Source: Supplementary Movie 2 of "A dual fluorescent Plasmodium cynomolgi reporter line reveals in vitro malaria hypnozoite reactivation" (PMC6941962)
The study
The authors made a transgenic line of the monkey malaria parasite P. cynomolgi (M strain) carrying a centromere plasmid. GFP is driven by the constitutive hsp70 promoter, and mCherry by the promoter of lisp2, a liver-schizont marker. They examine the line across the life cycle and use it to follow individual liver-stage parasites over time.

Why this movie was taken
It is part of the basic description of the line in blood and mosquito-transmission stages. A drop of blood, drawn for mosquito feeding from a rhesus monkey at day 12 after infection with transgenic blood-stage parasites, was viewed live on a Leica inverted widefield fluorescence microscope (63x oil objective according to the methods). The text describes incubating such blood at room temperature for 10-15 min. Single panel, green only: green is parasite GFP; host cells are not labelled. The caption refers to one gametocyte. No clock, scale bar or labels are visible in the frames supplied; frame interval and duration are not stated.

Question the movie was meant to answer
What changes in shape and movement, if any, does a transgenic gametocyte show in blood outside the host?

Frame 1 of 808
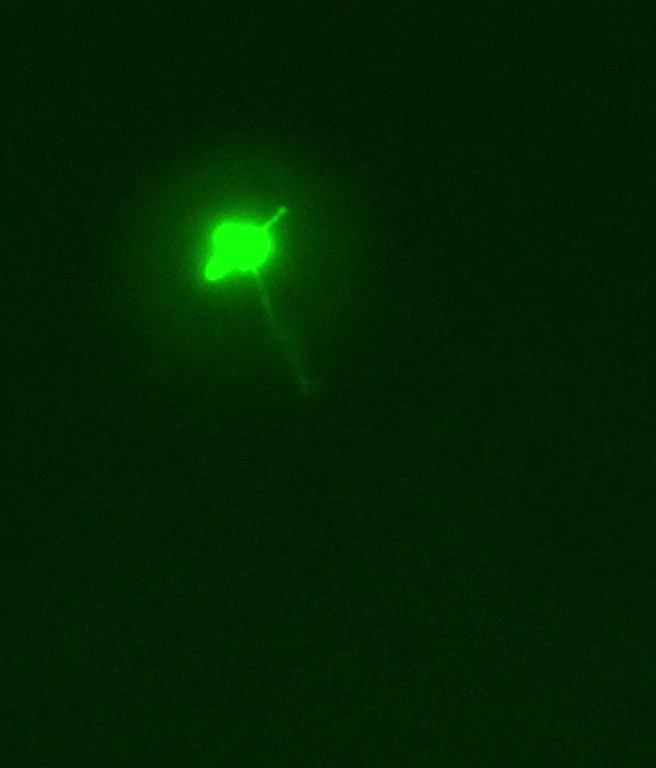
The system is a sexual-stage malaria parasite in drawn blood, carrying cytosolic GFP under the constitutive hsp70 promoter; GFP therefore reports where parasite cytoplasm lies, not its sex or stage, and the host red cell is invisible. In the circulation, mature gametocytes wait, arrested, inside red cells. From other *Plasmodium* work, cooling together with a rise in pH (CO2 loss in drawn blood) or mosquito xanthurenic acid triggers cGMP and calcium signalling. The parasite rounds up and escapes its red cell. A female becomes a single, non-motile gamete, whereas a male replicates its genome three times, assembles axonemes in its cytoplasm and releases up to eight flagellated gametes within roughly 10–20 minutes: exflagellation. The movie tests whether this transgenic parasite can still make such changes.

This gametocyte already seems activated: its compact, GFP-filled body bears a blunt lobe, a short, thin process with a slightly swollen tip, and a much longer, fainter filament. Such thin extensions fit emerging male gametes, whose slender cytoplasm would hold little GFP, so the cell is probably a male in exflagellation. Membrane tethers or other protrusions could look similar in one still; active, whip-like bending would favour axoneme-driven gametes. Saturation of the body hides any internal organization.

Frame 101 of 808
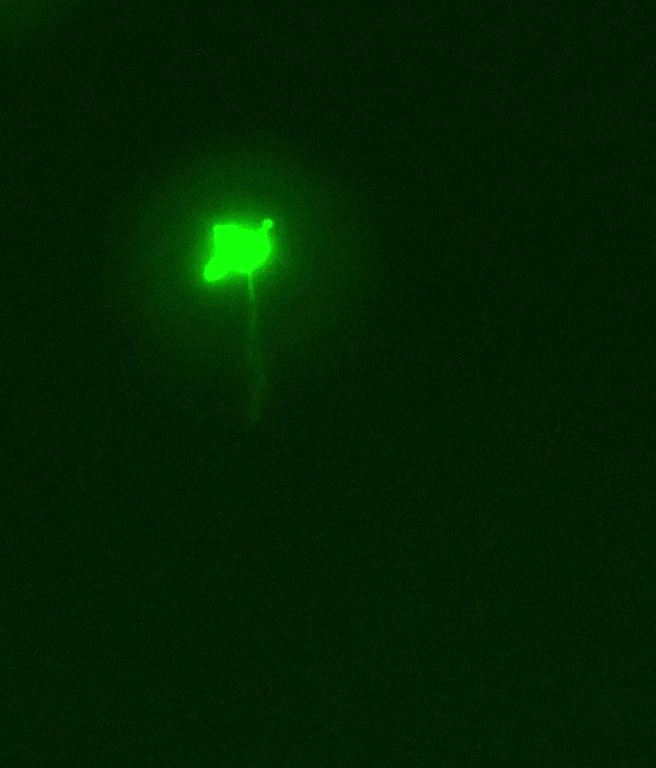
The male gametocyte is probably exflagellating, with one gamete beating fast while still tethered. The long filament stays anchored at its base on the body, swings one way, reverses across to the other side with a curved shaft, then returns toward the middle. Its outer shaft is smeared to about twice the width of its inner part, while the body edge stays sharp, so its strokes are probably faster than one exposure, although tilting out of focus could add to the smear. The body barely moves or turns, so a steady flow of plasma would not easily explain the reversals. Dynein sliding the axoneme's microtubules probably drives them; in other *Plasmodium*, vigorous beating of this kind helps finish cytokinesis and free the gamete (PMC4150949).

A faint, slender GFP-bearing object resembling the filament also crosses the field, appearing in four successive images along a bending path and covering roughly four to six body widths between images. It is probably a single free male gamete swimming past, though its parent cell is unseen and more than one gamete cannot be excluded. Meanwhile the short process shrinks to a bead near the body, by retraction or tilting, and the body outline becomes more angular, perhaps because axonemes inside push or pull on its membrane. The long filament has not detached.

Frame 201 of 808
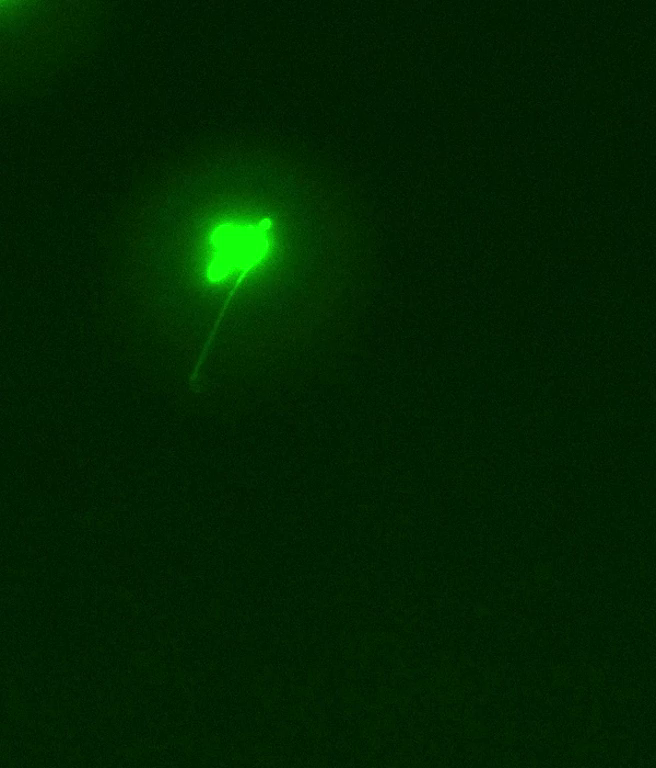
The male gametocyte's emerging gamete still bends without breaking free, but its fast beat seems to be waning. The filament first hangs nearly straight with a blurred shaft, then kinks sharply beside the body while its outer part swings toward the blunt lobe. It later straightens on that side, with its shaft now only about half as wide as the earlier smear and correspondingly brighter, although the body edge is no sharper. That fits an axoneme that hardly moves within one exposure; the shaft settling into focus could contribute. A limp membrane tether dragged by flow would not readily form such a tight bend near its anchor; dynein-driven sliding of microtubules probably would, although drift could bias the filament toward one side.

Just before the last straightening, the filament briefly looks like two strands or a loop. This could be one gamete folding back or moving during the exposure, or a second gamete sharing the exit site; the single shaft that follows does not settle which.

The bead opposite persists, and a second small knob comes and goes on the body surface, perhaps where axonemes inside push outward, but no new gamete clearly emerges there.

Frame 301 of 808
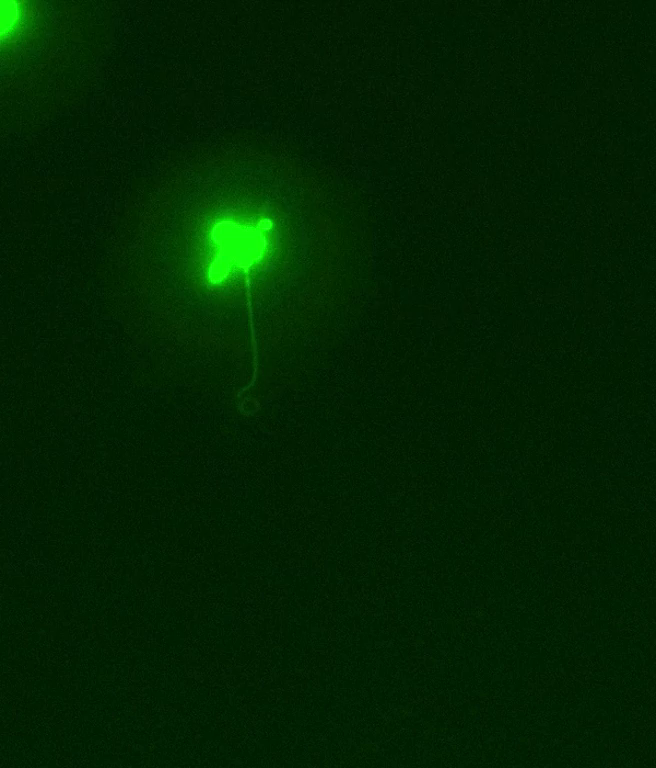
The gamete remains tethered, but its shaft has largely stopped beating and its activity is now concentrated at the far end: the tip hooks one way, ripples, hooks the other way and finally curls into a small ring, while the inner shaft stays nearly straight and swings from the lobe side back to the middle. The shaft is narrow and sharp in almost every image, about half as wide as the earlier smear, so it no longer sweeps out a visible fan within one exposure. Free gametes of other *Plasmodium* beat in a fast or a slow mode (PMC4150949), so this one may have slowed, or its axoneme may be stalling. The shaft could also be held taut, in which case part of it may be a membrane tether. The changing tip fits dynein still working there. Small GFP beads near the base probably mark cytoplasm trapped in that neck. The shaft doubles briefly again, so a second strand remains possible.

Beside the persistent bead, a faint, curved process appears and changes shape, perhaps a second gamete starting to emerge, though it is barely above the glow. A bright neighbouring parasite gradually drifts into view.

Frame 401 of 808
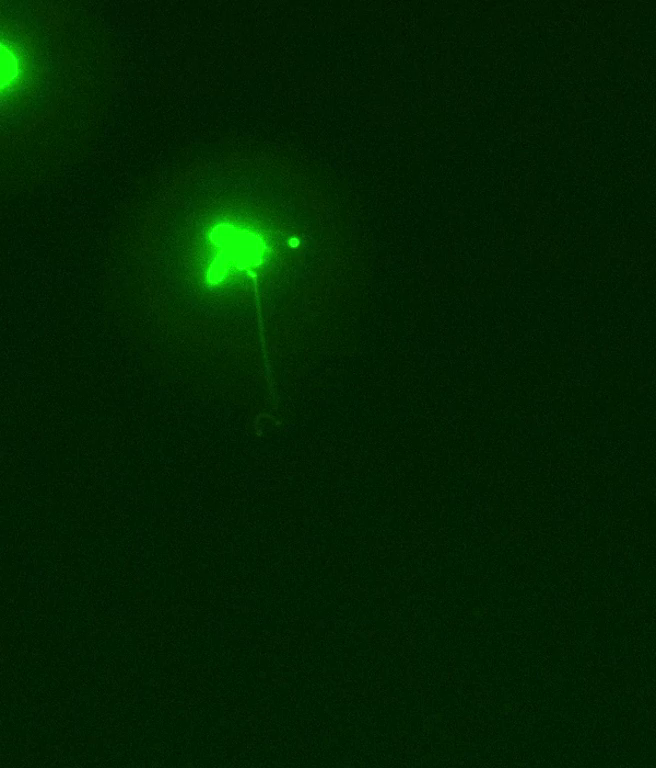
The gametocyte is now shifting a small packet of cytoplasm at its surface, probably through pull from a second emerging gamete. The persistent GFP bead stretches away from the body, separates by a dark gap, returns to touch it, then moves out farther. Coming back suggests an elastic membrane tether too thin to show, although a loose vesicle drifting past the body is possible. The faint process beside it also lengthens, changes direction and shortens, which modestly supports a second axoneme.

The first gamete stays tethered. Its far end uncoils, zigzags and hooks again while the shaft remains nearly straight, so probable dynein-driven bending still does not free it. The neighbouring parasite drifts in roughly the direction the filament hangs, so flow may help keep the shaft taut, but would not easily explain the tip's repeated reshaping. Transient beads at the far bend and then at the neck probably mark cytoplasm caught in a narrow membrane sleeve.

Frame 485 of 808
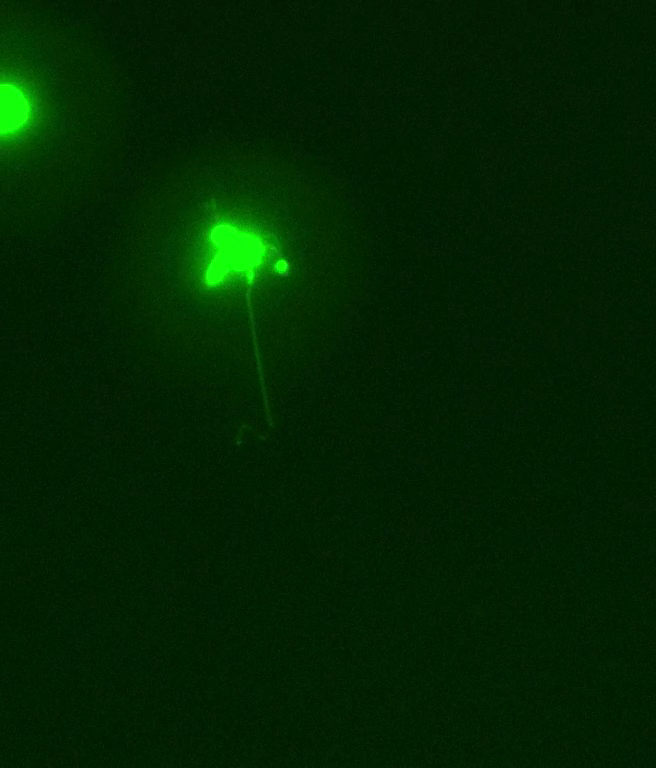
The male gametocyte is probably pushing out gametes at more than one site. A new GFP-filled spike rises from its surface beside the upper lobe, on the far side from the long filament, lengthens, and changes direction; it now ends as a faint, bent tip. Growth and redirection at a fixed base suggest an axoneme pressing outward in a membrane sleeve, though a passive membrane protrusion remains possible.

The cytoplasmic bead moves back and forth around the flank at a limited distance, and a thin, curved strand visibly links it to the body in several images. This makes a loose vesicle unlikely; the bead is probably residual cytoplasm carried on a tether or on a second gamete. A second, smaller bead shows between it and the filament's base for several images, probably another packet of trapped cytoplasm.

The first gamete is still attached. Its far end stays hooked, with modest reshaping, while its shaft swings slowly as an almost perfectly straight rod and the neck at its base draws out into a brighter stub with a kink beyond it, as expected if the anchorage is being pulled. Failure to detach may reflect a strong membrane neck, but the shaft shows no bending wave, so weak motor drive is an equal candidate; in other *Plasmodium*, vigorous beating is needed to free gametes (PMC4150949).

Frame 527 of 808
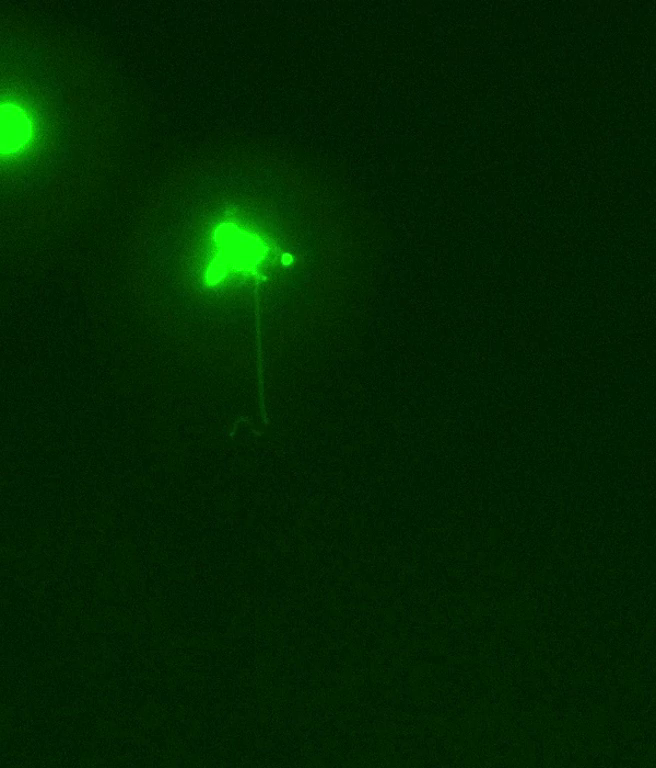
The gametocyte keeps flexing processes at several sites but releases no gamete. The strand holding the cytoplasmic bead bows outward in a clear arc while the bead shifts around the flank, inward and out again. A stretched membrane tether should run straight, so this curvature weakens my elastic-tether reading and favours a second, partly emerged gamete stiffened by an axoneme, with the bead as cytoplasm trapped along it; a slack tether bent by flow could look similar.

The spike by the upper lobe swings from one side to upright, then becomes a short, blurred stub. It has therefore not kept growing: it may be beating in place, retracting or tilting out of focus.

The first gamete's shaft swings to hang nearly straight from the body, while its far end keeps a wavy bend of modestly changing shape. At its base the bright stub shrinks and a small beaded spur turns sideways, probably cytoplasm moving within the neck or another short process there. The anchorage is being reshaped but still holds.

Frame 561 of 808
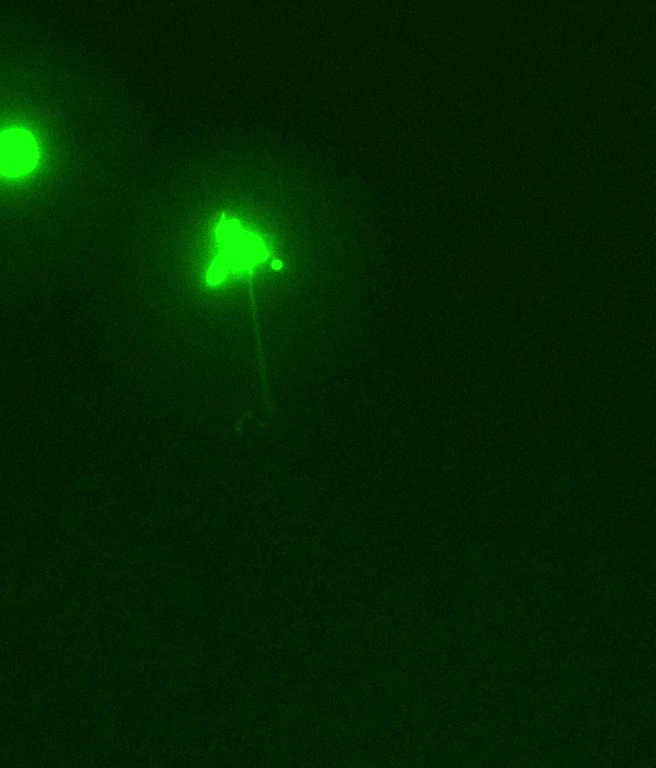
The male gametocyte is still working its attached processes without releasing a gamete. The upper-lobe spike tilts outward as a faint thread, nearly disappears, then returns as a short, sharp, upright point from about the same site. That recovery argues against simple loss of the process and fits a short axoneme-bearing tip moving in and out of focus, although a membrane protrusion that repeatedly extends and retracts could do the same.

The cytoplasmic bead moves in toward the flank, out slightly and in again, so its link still holds. At the first gamete's neck the beaded spur is gone, making transient cytoplasm or membrane there likelier than another gamete. The straight shaft swings away from the blunt lobe and partly back, while its far end folds up and reopens into a wave, probably still dynein-driven.

The neighbouring parasite drifts farther into view, smooth and round with no visible processes. It could be a female, a male that is not exflagellating or an asexual parasite, because the constitutive reporter does not tell them apart.

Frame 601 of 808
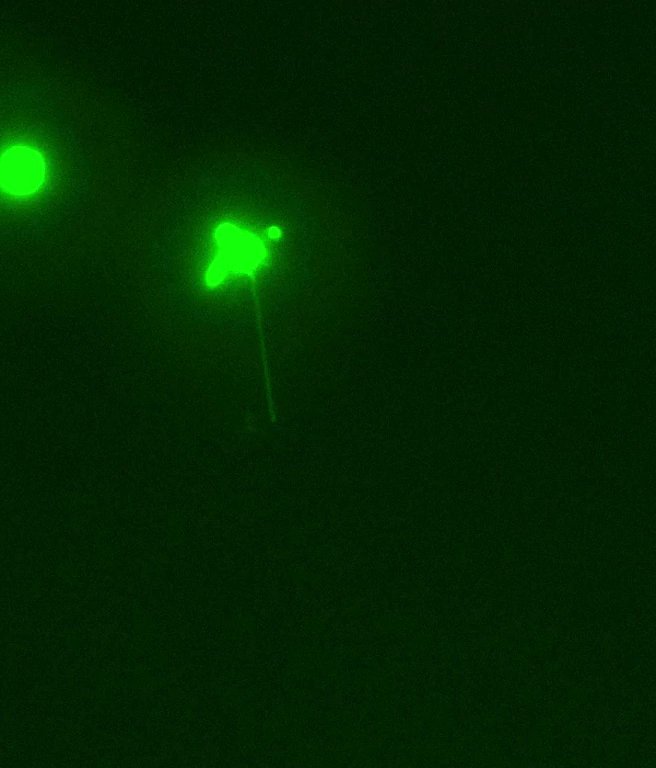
The gametocyte is still moving its tethered cytoplasmic bead, and this time the movement runs against the likely flow. The bead rises along the flank, comes in to touch the body, moves out again, then shifts quickly toward the upper lobe, while the neighbouring parasite keeps drifting the opposite way. Plasma flow alone would not easily carry the bead there, so a partly emerged second gamete swinging its trapped cytoplasm is more likely, although elastic recoil of a tether could contribute.

The upper-lobe spike shrinks to small, changing nubs and is finally not resolved. It may have retracted or tilted out of focus; either way, no gamete has visibly emerged there.

The first gamete's shaft remains straight and anchored, swinging only slightly. Its wavy far end fades to a faint speck beside the shaft's end, probably because it has moved out of focus, so its beating can no longer be judged. Small knobs appear briefly near the neck, probably shifting cytoplasm, without detachment.

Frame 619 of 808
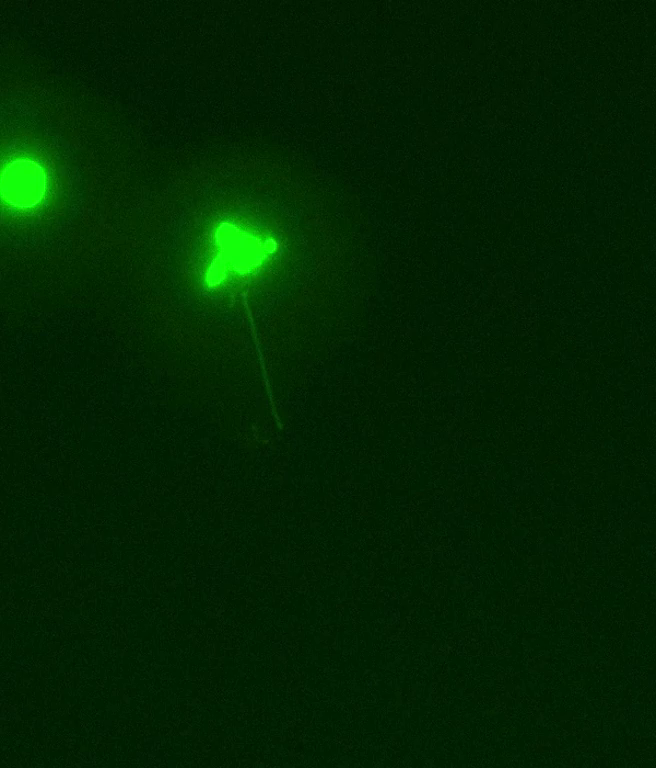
The first gamete may be breaking free, the first sign of release in this movie. The neck at its base is initially drawn into a short, pointed stub that still joins body and shaft. The body then becomes rounded there, and a dark gap separates it from the shaft, whose near end is now slightly forked beside a small, faint curl. The whole shaft has moved outward while keeping nearly its full length, which fits a taut membrane neck snapping and recoiling into the body. An unbroken tether too thin to hold visible GFP, or a neck tilted out of focus, could look the same; clear drift away would settle it.

The faint far end is again just resolved as a small hook, too dim to judge its beating. The neighbouring parasite drifts in the same general direction, so flow may have added to the pull.

The cytoplasmic bead first stays out, then drops back against the flank, so its own link has probably held.

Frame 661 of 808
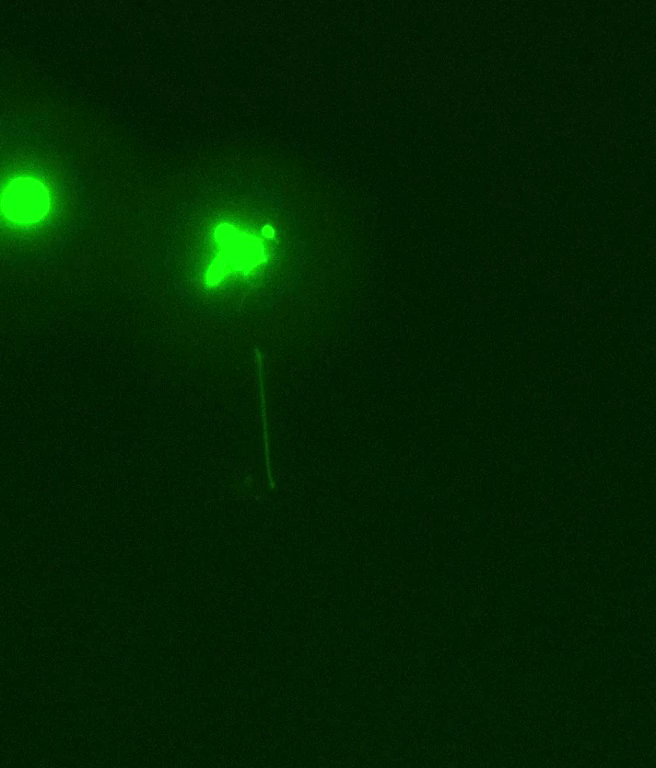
The male gametocyte has probably released its first gamete. The gap between body and shaft widens steadily, and the whole filament moves away at nearly constant length, which settles last note's doubt in favour of a broken neck. The freed shaft stays almost straight, with only a small, changing hook at its near end. A tether stretched out by pull should shorten or go slack once cut, so this weakens my idea that tension kept the shaft straight and favours an axoneme stiffening it.

The gamete outpaces the neighbouring parasite in the same general direction. Swimming could contribute, but the shaft shows no clear travelling bend, so much of the motion may be flow, which carries objects differently with size and depth. The faint far end still reshapes slightly, perhaps residual beating.

At the vacated exit site, faint, thin strands now appear, either membrane remnants or another gamete emerging. The cytoplasmic bead keeps moving out and back along the flank, so it probably remains tethered.

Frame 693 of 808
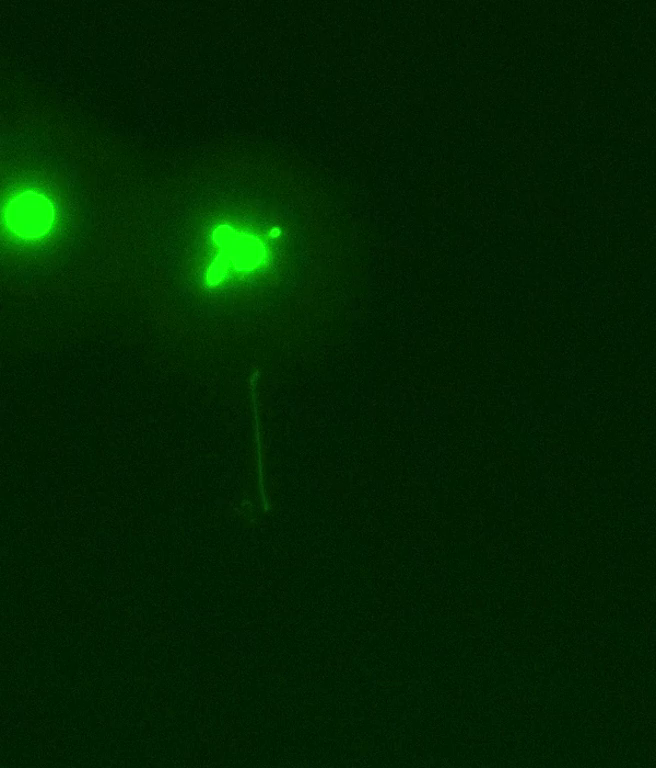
The released gamete is probably still beating at its ends, although flow may do much of the carrying. Its stiff shaft rocks one way and back about its own middle, the two ends swinging oppositely, while the hook at its near end and the faint far end keep changing shape. A steady current would not readily reverse that rotation, so dynein-driven bending at the ends is likelier, with the straight part turning in response. The gamete's outward travel nearly pauses and then resumes just as the neighbouring parasite's drift speeds up. That timing is compatible with shared flow, but it rests on four new images, so it hardly weighs against swimming.

At the vacated exit site, a faint thread shifts and then is no longer resolved, and the ragged flank beside it becomes smooth and rounded. Membrane remnants being drawn back would fit, as would a second gamete folding in or leaving focus; no second release is seen. The cytoplasmic bead drops against the flank, then moves out again toward the upper lobe, so its link probably still holds.

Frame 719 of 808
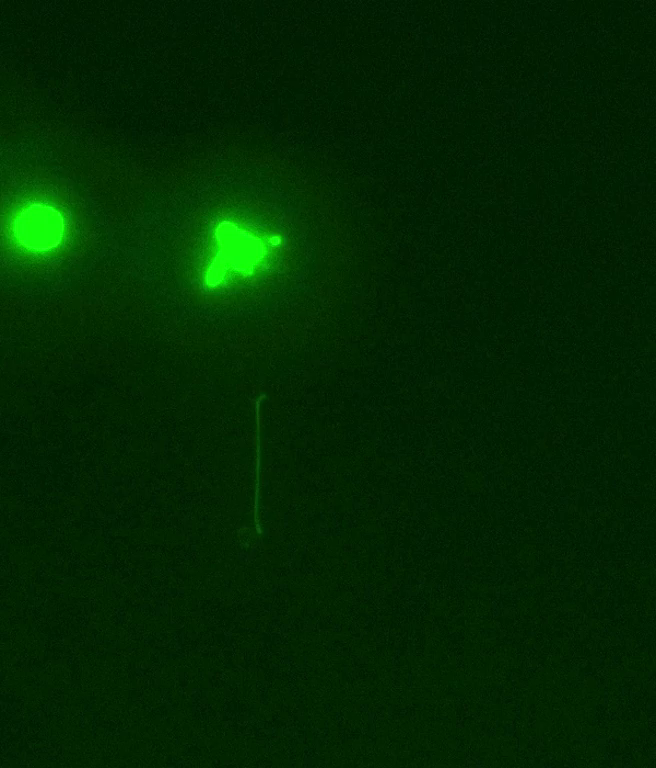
The gametocyte is still pushing out and drawing in fine processes after releasing its first gamete. A faint thread reappears on the flank near the vacated exit site, shifts and shortens, leaving small knobs. Its return weakens my suggestion that membrane remnants were simply being drawn back; a part-emerged gamete moving in and out of focus is more likely, though extending and retracting membrane could look the same. The body also becomes more angular and draws out to a point that meets the cytoplasmic bead. This visible bridge supports a lasting link and suggests pull on the membrane, but no second gamete is released.

The freed gamete keeps its stiff shaft while its ends bend independently: the near hook straightens, then re-forms, and the far kink opens and partly returns. This fits residual dynein activity. The gamete and the neighbouring parasite again advance little at first, then speed up together, the gamete going about twice as far. Flow could carry both, but three new images cannot separate it from swimming.

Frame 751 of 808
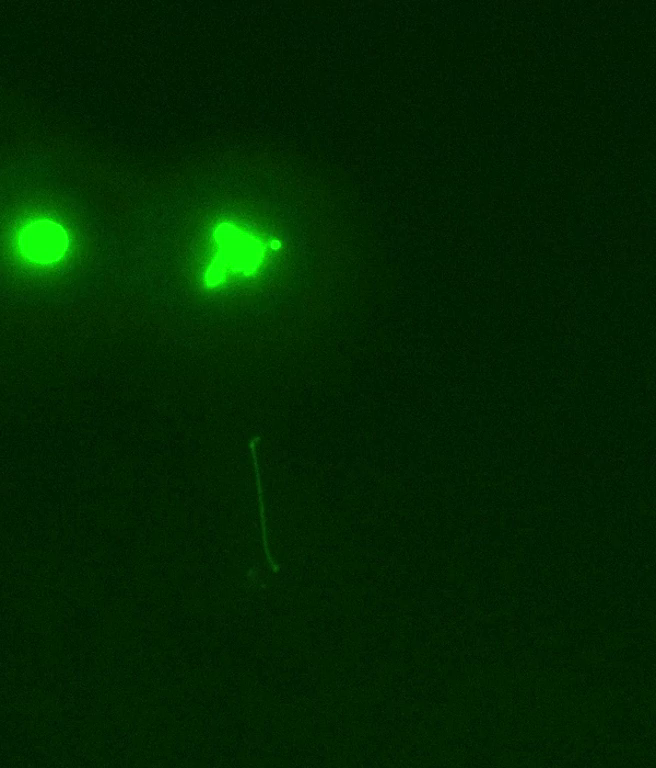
The released gamete keeps moving away, now almost three times as far as the neighbouring parasite over the same stretch. The neighbour drifts on at about its earlier overall pace, while the gamete speeds up after the first step and then travels outward steadily. The larger gap allows some self-propulsion, but uneven flow, perhaps at a different depth, could also explain it.

During the same stretch the shaft tilts clearly to one side and stays tilted, and the near-end hook shortens to a bead, straightens and then re-forms. The far end keeps its outward bend beside a faint, changing curl. Such bending probably reflects dynein still working on the axoneme, but no clear wave runs along the shaft, so efficient swimming is not shown.

The gametocyte first draws its cytoplasmic bead against the pointed flank, then lets it out to a narrow gap again, as an intact tether would allow. A small spur near the vacated exit site appears and fades, but no second gamete is released.

